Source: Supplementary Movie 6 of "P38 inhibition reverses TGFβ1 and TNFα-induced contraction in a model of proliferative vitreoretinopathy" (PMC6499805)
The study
The authors culture retinal pigment epithelial (RPE) cells from adult human donor eyes, replate them as dislodged cells, and expose them to the cytokines TGFβ1 and TNFα, as a dish model of proliferative vitreoretinopathy, an eye disease in which membranes form on the retina. They test the part played by p38-MAPK signalling.

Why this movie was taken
It tests adding a p38 inhibitor, SB 202190, to cells already exposed to the cytokines. Cells were seeded at 100,000 per well in an uncoated 24-well plate with 3% serum and, after 24 h, given TGFβ1 and TNFα (10 ng/ml each); the inhibitor came later. Single-panel, phase, grey-scale time-lapse with no fluorescent marker; black side bars are only borders. One image every 30 min; the text gives about 3 days of cytokines then 24 h with inhibitor, the movie legend 96 h of imaging. No clock or scale bar is visible in the frames supplied, and the frame of the medium change is not known. Many file frames are repeats.

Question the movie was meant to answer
How do the shape, arrangement and movement of the cells change over time with the cytokines, and does anything change after the p38 inhibitor is added?

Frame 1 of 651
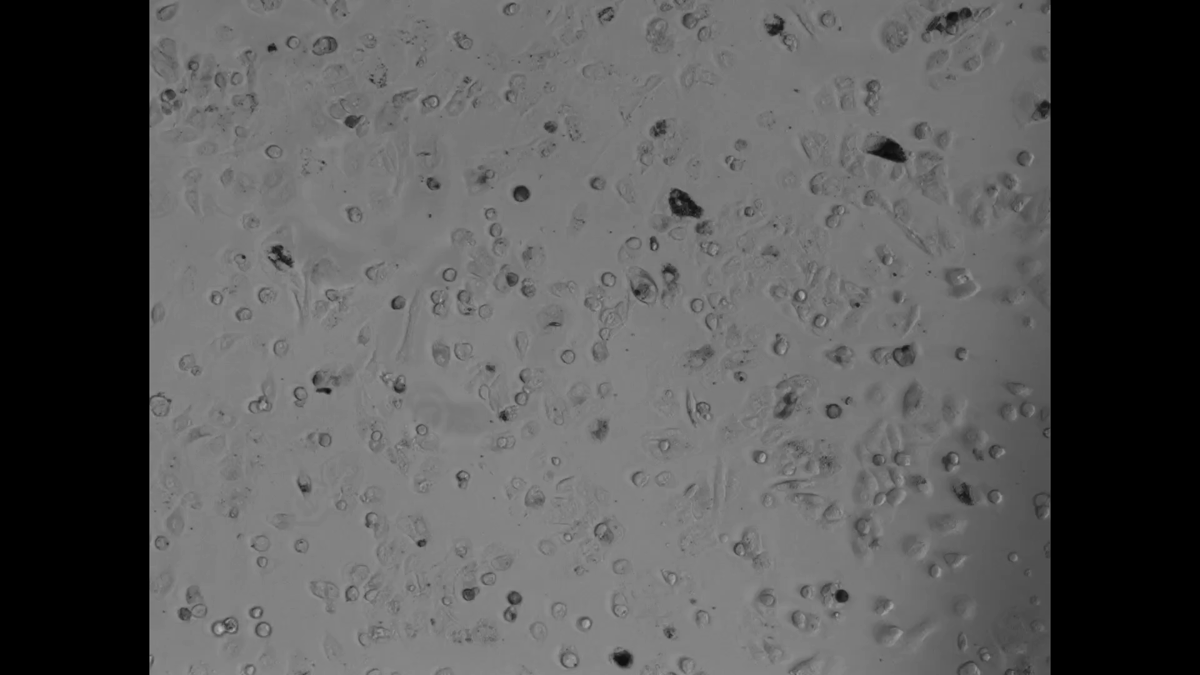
Adult human RPE cells are trying to rebuild a tissue after being lifted from their neighbours. In the eye they form a stationary, pigmented monolayer of tightly joined polygonal cells beneath the photoreceptors. Losing those contacts is known to make them plastic: TGFβ1, through SMAD and other pathways including p38, drives a mesenchymal programme of motility, matrix deposition and contractility, while TNFα adds NF-κB and further p38 activation. Together they mimic the signals thought to turn dislodged RPE into contractile membranes in proliferative vitreoretinopathy. The experiment asks whether blocking p38 with SB 202190 still alters cells already committed to that response.

At this moment the population is sparse and unorganised. Many cells are flattened onto the plastic, some polygonal or broad and a few already spindle-shaped, while many others remain round, either still attaching, loosely settled or dying; one still image cannot separate these. Small loose patches of spread cells touch, but bare substrate lies between them and no continuous epithelium exists. A few cells are packed with dark granules, probably melanin, whereas most are pale, so pigment load varies widely. The spindle shapes alone do not show a cytokine effect, since freshly replated RPE cells also elongate as they spread and migrate.

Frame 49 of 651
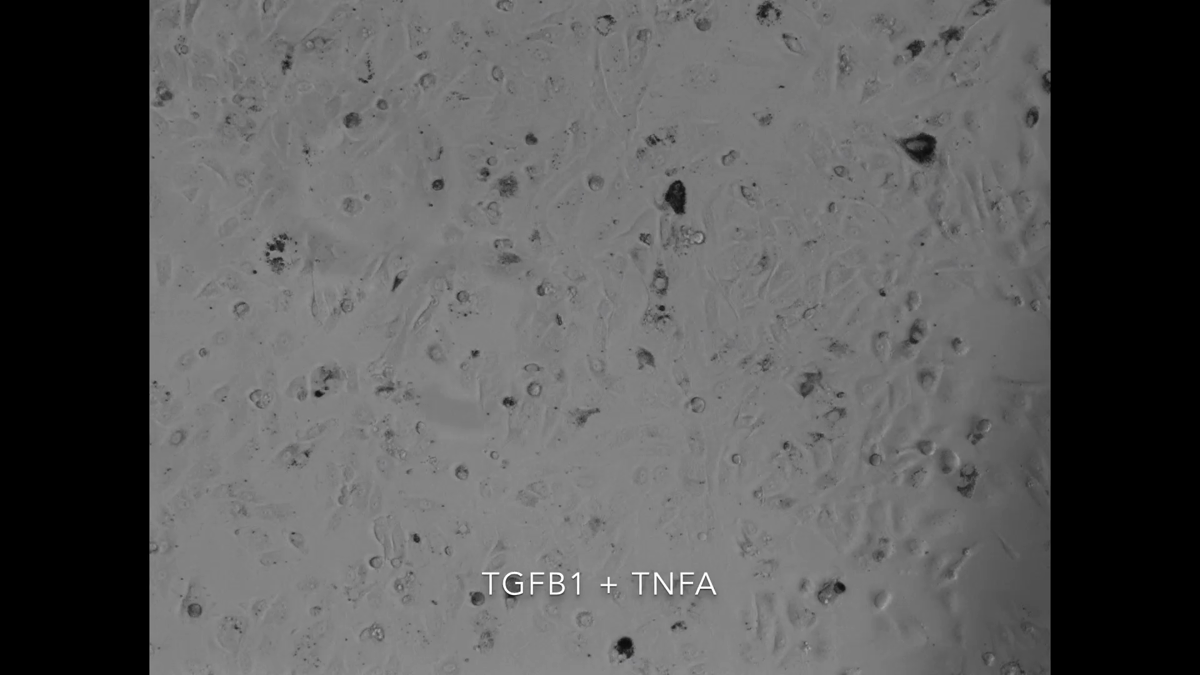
The RPE cells are moving from settling onto the plastic to spreading and crawling across it. Round cells become much scarcer, and they do so gradually rather than in one step, while pale flattened cells cover more of the formerly bare substrate. This suggests that many of the round cells were still attaching, though some may have detached or died. Spreading of this kind probably depends on integrin adhesions and actin-driven lamellipodia.

More cells are now elongated, and neighbours line up in small parallel groups, but the field has no shared direction and no cobblestone sheet. Motility varies: one heavily pigmented cell changes from a slab to a pointed, triangular form, while another stays compact and nearly in place. In a third, the dark granules spread apart, as expected when a cell flattens.

The caption confirms cytokine exposure. The elongation fits an early mesenchymal response, but ordinary spreading after replating could produce much of it, and no untreated cells are shown here.

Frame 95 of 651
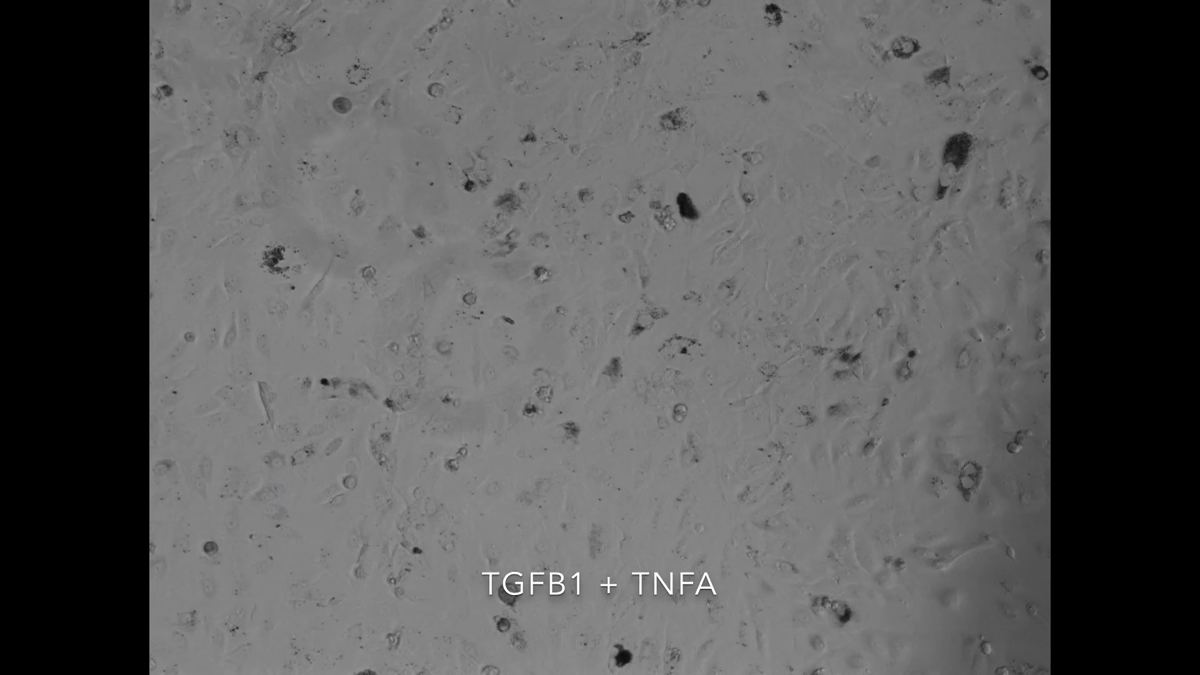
The RPE cells have moved on from attachment and are now reshaping and shifting position individually. Fewer remain round, and the pale cells lie flatter and fainter, with small parallel groups but still no shared direction or cobblestone packing. This is consistent with weak or short-lived junctions, though junctions cannot be judged directly here.

The heavily pigmented triangular cell shows polarity developing. It first opens around a pale, pigment-free oval, probably its nucleus, then lengthens as it creeps a short distance, with most granules ahead of the oval and a narrow tail behind. Front protrusion and actomyosin-driven rear retraction would probably reposition the organelles this way. The compact pigmented cell barely moves, tilting only late, so responsiveness or adhesion differs between cells.

The cell whose granules had dispersed now holds them in a tighter clump, so I would no longer read that dispersal as lasting flattening.

The caption still lists only the cytokines, so these changes belong to the pre-inhibitor baseline.

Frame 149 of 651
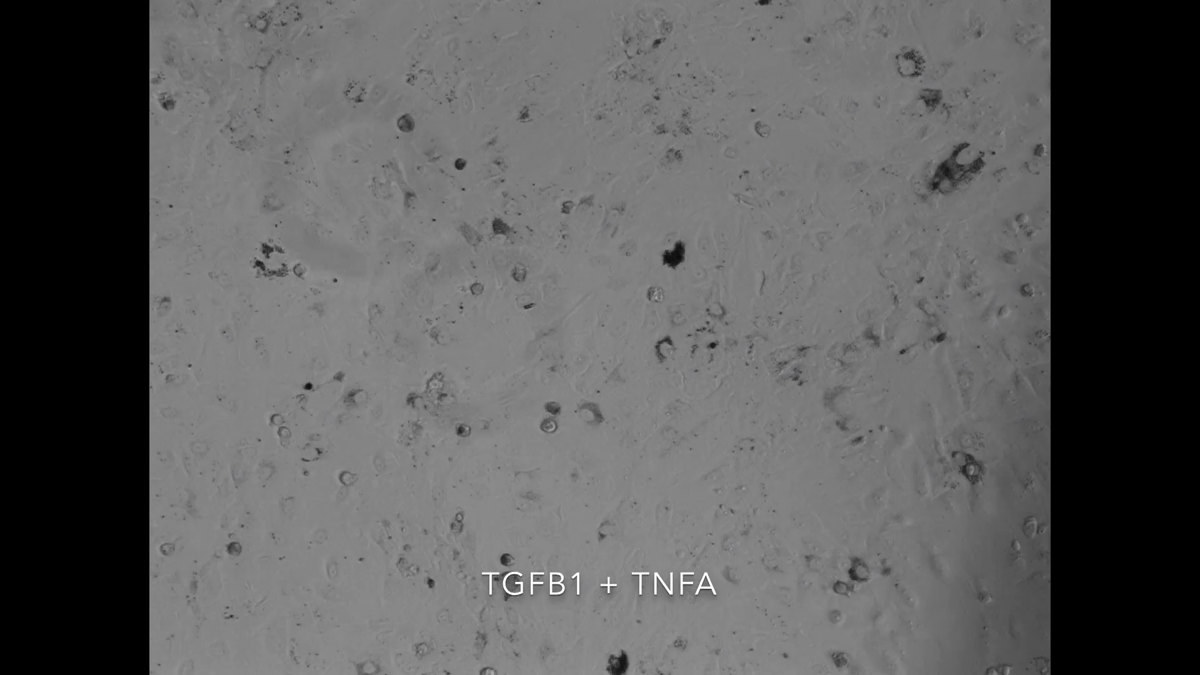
The RPE cells keep remodelling individually under the cytokines, and their polarity proves unstable. In the large pigmented cell, the tail first lengthens, then the body broadens and swings to a diagonal. The pale oval that is probably its nucleus ends near the opposite end from the tail, with most granules now on the tail side. This reverses the arrangement I described earlier, so that was a passing state rather than a settled front and rear. Competing protrusions and shifting actomyosin tension could do this, though the cell gains little ground.

The compact pigmented cell is not as inert as I suggested. It turns repeatedly almost in place, then shifts modestly and ends with a ragged outline. It may be loosely attached and starting to spread, or being pushed by pale neighbours.

Pale cells remain flat, some elongated, without a shared direction or cobblestone sheet, and some round cells persist. With the caption still cytokines only, none of this reflects p38 inhibition.

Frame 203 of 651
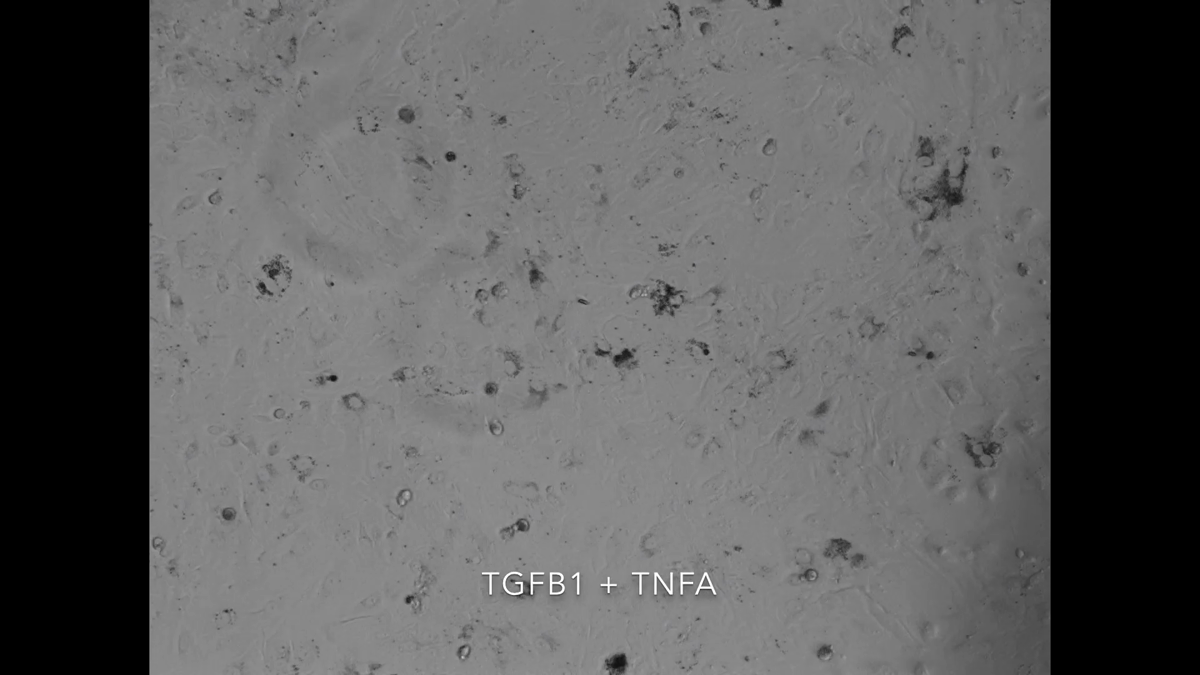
The RPE cells are still remodelling individually under the cytokines, and the most heavily pigmented one breaks up and hands its melanin to several places. The compact dark cell first elongates and loosens its granules. A small spray of them moves off to one side and settles as a separate clump. The remainder gathers into a rounded but ragged mass, then stretches over about 2–3 h into two unequal bodies. One ends beside a smaller pigmented cell that was already there, while pale, nucleus-like ovals appear within the other.

At least three destinations and the early scattering fit a dying or poorly attached cell whose pigment is taken up by neighbours better than a single mitosis. RPE-derived cells are known to engulf free melanosomes in culture (PMC6760193). Division of an overloaded cell, or two overlapping cells pulling apart, remains possible, because no chromosomes or membranes can be seen.

The large pigmented cell again broadens around its pale, probably nuclear oval, then narrows and ends ragged with several projections. A smaller pigmented neighbour creeps steadily toward it until the two nearly touch, so even pigment-laden cells can migrate.

Pale cells remain flat, some elongated, without a shared direction or cobblestone sheet. The caption still names only the cytokines, so this remains pre-inhibitor behaviour.

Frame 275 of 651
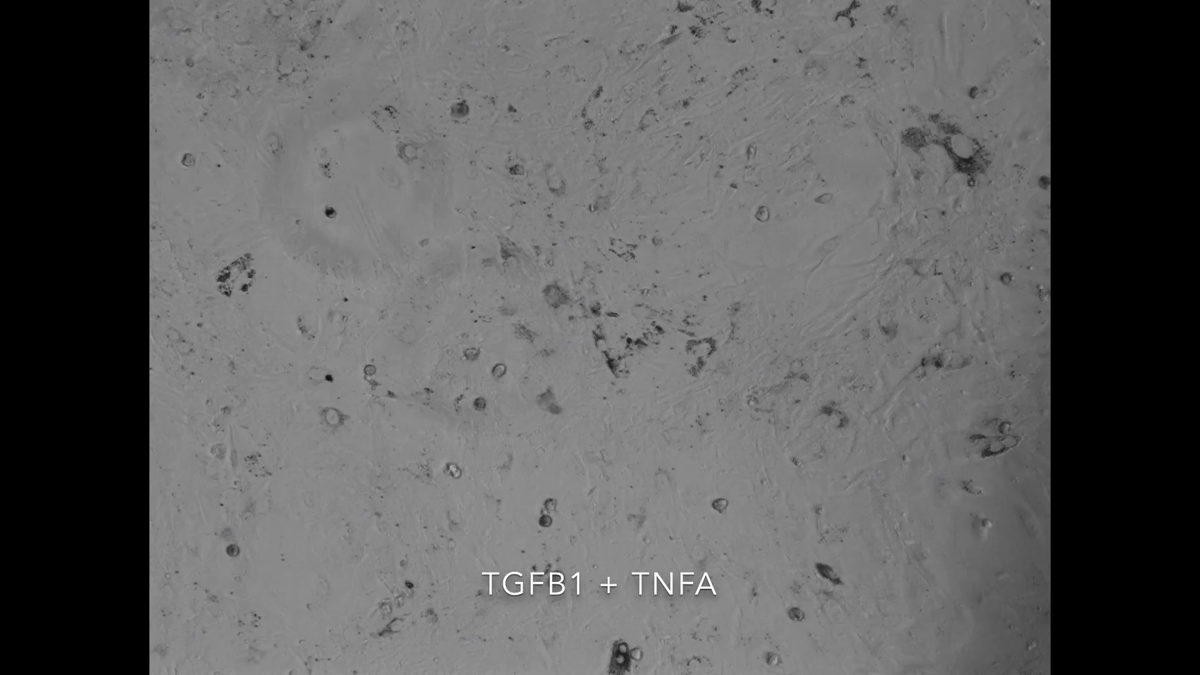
The RPE cells are beginning to organise collectively. Pale cells in the half of the field near the large pigmented cell have lengthened into slender spindles lying side by side in diagonal bands, which emerge gradually and bend around a smoother, sparsely marked area. This is the first clear alignment beyond small groups, though it remains regional. Crowded elongated cells commonly align through contact guidance and by steering along one another. The pattern fits a cytokine-driven mesenchymal state, but crowding probably contributes, since untreated cells filmed in the same study also elongate and line up in small patches once they fill the dish.

The large pigmented cell reopens around its pale, probably nuclear oval, while its smaller neighbour changes shape beside it and remains a distinct body, so contact has not visibly led to fusion. Near the centre, a compact star-shaped pigment mass loosens into short clumps, some ending around another pale oval. Flattening could spread melanin this way, as could neighbours taking up released granules.

With the caption still cytokines only, this alignment precedes p38 inhibition.

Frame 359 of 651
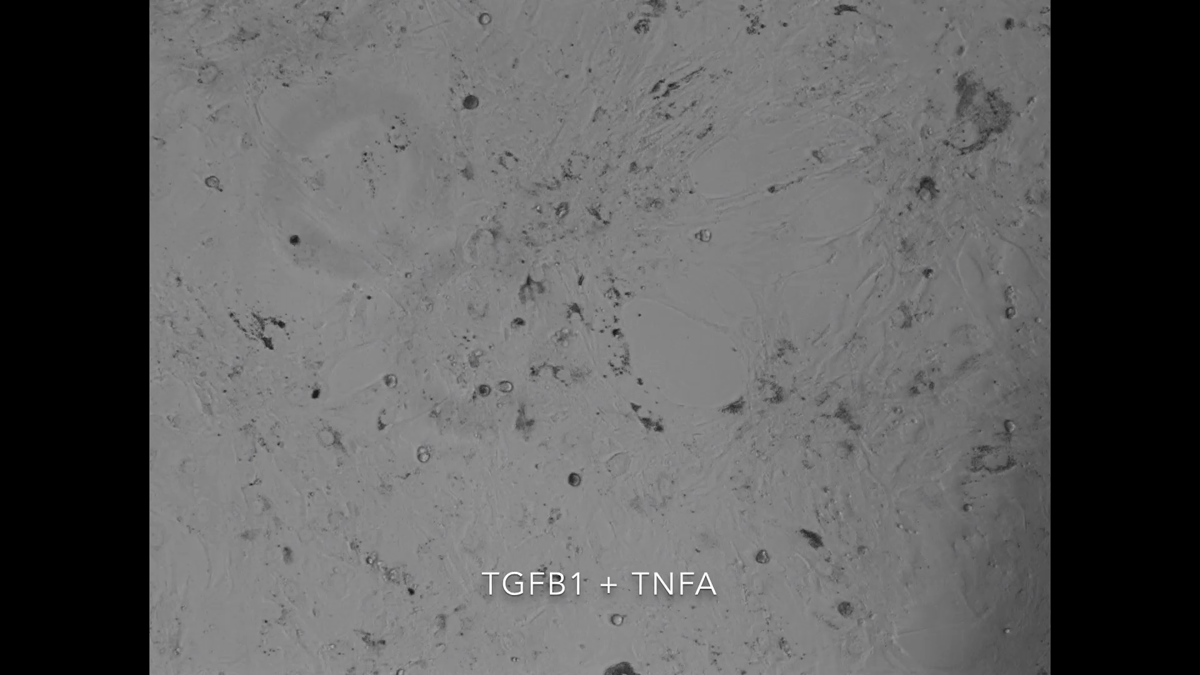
The RPE layer is now pulling itself apart into crowded bands and open gaps, the strongest collective behaviour so far. The first sharply bordered opening appears between the central cluster and the large pigmented cell: an oval clears within about half an hour, with elongated strands crossing or bordering the tissue beside it. Near the centre, two pigmented cells or clusters that sat side by side draw away from each other more gradually. A thin pigmented process stretches across the widening space, then disappears, and a second smooth, rounded opening takes its place a few hours after the first. Melanin now lines its opposite margins, while slender cells curve along the edge.

The taut, curved borders suggest actomyosin tension passing between cells until weak contacts or adhesions to the plastic give way, as in contractile membranes. Active migration into bands could contribute; death alone explains the displaced neighbours poorly. Very thin cells may still cover the gaps. The smooth area I described earlier adjoins these openings and may have been an early site of thinning.

The caption still names only the cytokines, so gap opening apparently precedes p38 inhibition.

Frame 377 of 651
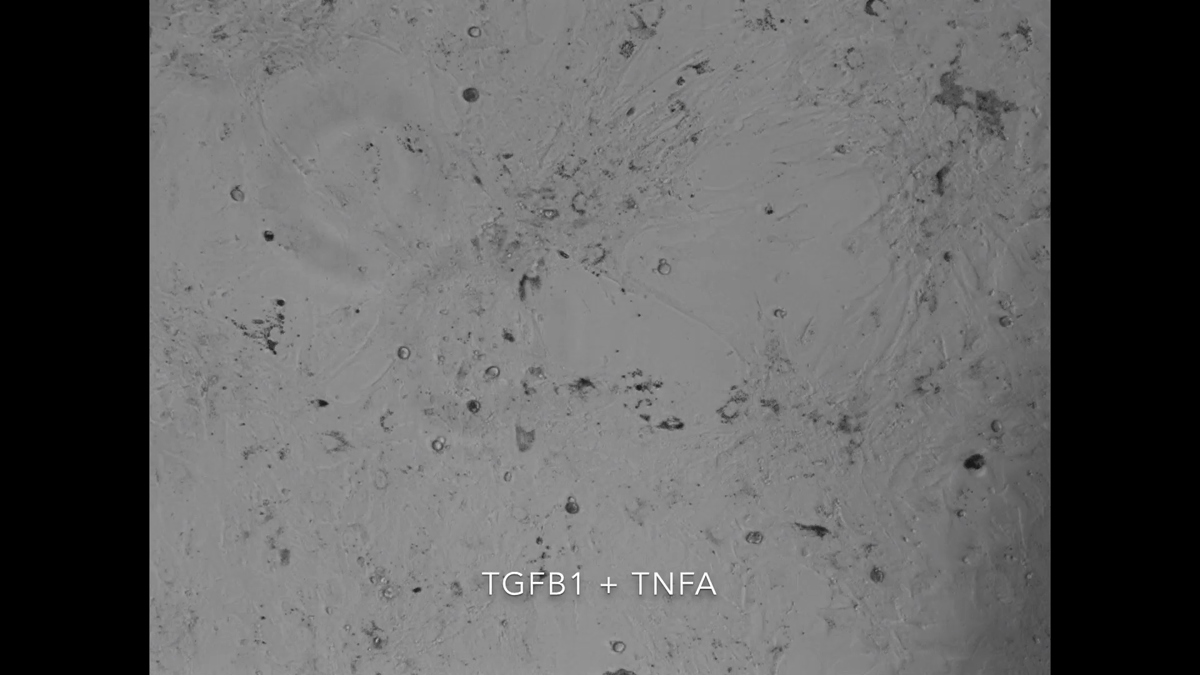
The RPE layer's tearing now spreads and its openings join, with cells gathering into denser bands around a larger bare area. The strands crossing the gap near the large pigmented cell largely disappear. The central opening holds its shape at first, then extends abruptly toward the densest cluster as the tissue on that side gives way. The melanin along that margin first tilts, then swings down to line the lower border, suggesting that these cells were pulled or retracted along with their contents.

A thin cellular strand persists between the openings and straightens from an arc into a taut diagonal. That strengthens the case for tension: a contractile strand freed from sideways pull should straighten. Slow change followed by sudden release fits adhesions failing under accumulated load, though traction was not measured.

The large pigmented cell draws into uneven lobes, and another, ring-shaped pigmented cell collapses into a compact dark body; retraction, mitotic rounding or death could explain this. The caption still names only the cytokines.

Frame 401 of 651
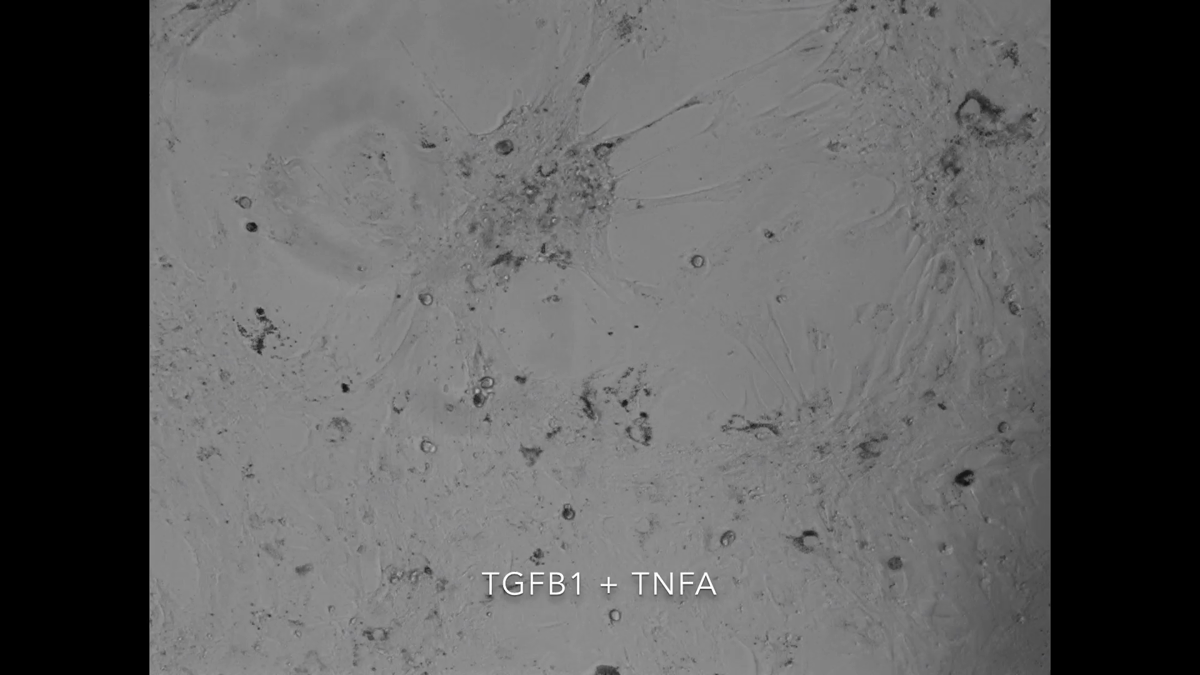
The RPE cells are condensing from a stretched sheet into a dense central aggregate, the clearest sign yet of contraction in this movie. The band running from the cluster toward the large pigmented cell first narrows, then late and quickly gives way to open gaps. Only a few taut cables remain, one carrying melanin along its length, and the cluster's edge curves inward between their anchor points, as expected where a contractile margin is pinned at a few sites.

The strand I described between the openings bows, fragments and disappears, and pigmented material near its inner end finishes at the cluster border. This fits loss of its far attachment followed by recoil. The aggregate becomes more granular and refractile, so its cells are probably rounding and piling up. Actomyosin pulling through cell contacts and matrix is likely, though inward migration could contribute.

The pigmented band below the opening shifts far less, so its adhesions probably still hold. The caption still names only the cytokines, so this condensation apparently precedes p38 inhibition.

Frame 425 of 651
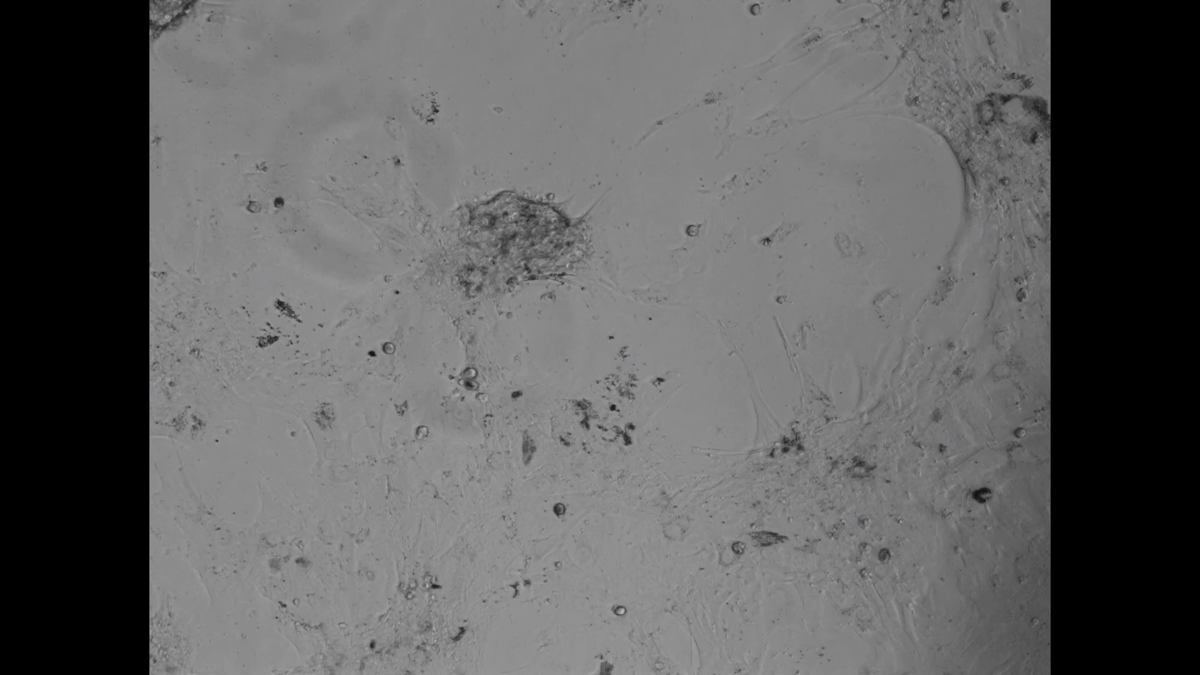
The central RPE aggregate is contracting into a compact mound as its anchors fail in sequence. The attachments on its side away from the lower pigmented band go first. That border draws inward, and the whole aggregate then shifts toward the lower band, by roughly a third of its own width, as a body under opposing pulls should when one side lets go. The cables toward the large pigmented cell hold longer, then come away in one rapid step, leaving only remnants on the plastic. The freed aggregate becomes slightly narrower, darker and smoother-edged, while the tissue on the far side recoils into a sharp concave margin beside the large pigmented cell. Retraction on both sides of the break supports shared tension, probably from actomyosin acting through cell contacts and matrix, better than inward migration alone.

Sparse flat cells and granules remain in the opening, so part of the layer stayed attached to the plastic. The lower pigmented band also remains, though its cells change shape.

The cytokine caption fades just as the last cables go and is now absent. The dish does not shift at that moment and no inhibitor label appears, so handling is unlikely to have torn the cables. Contraction was already well advanced, so I would not attribute it to p38 inhibition.

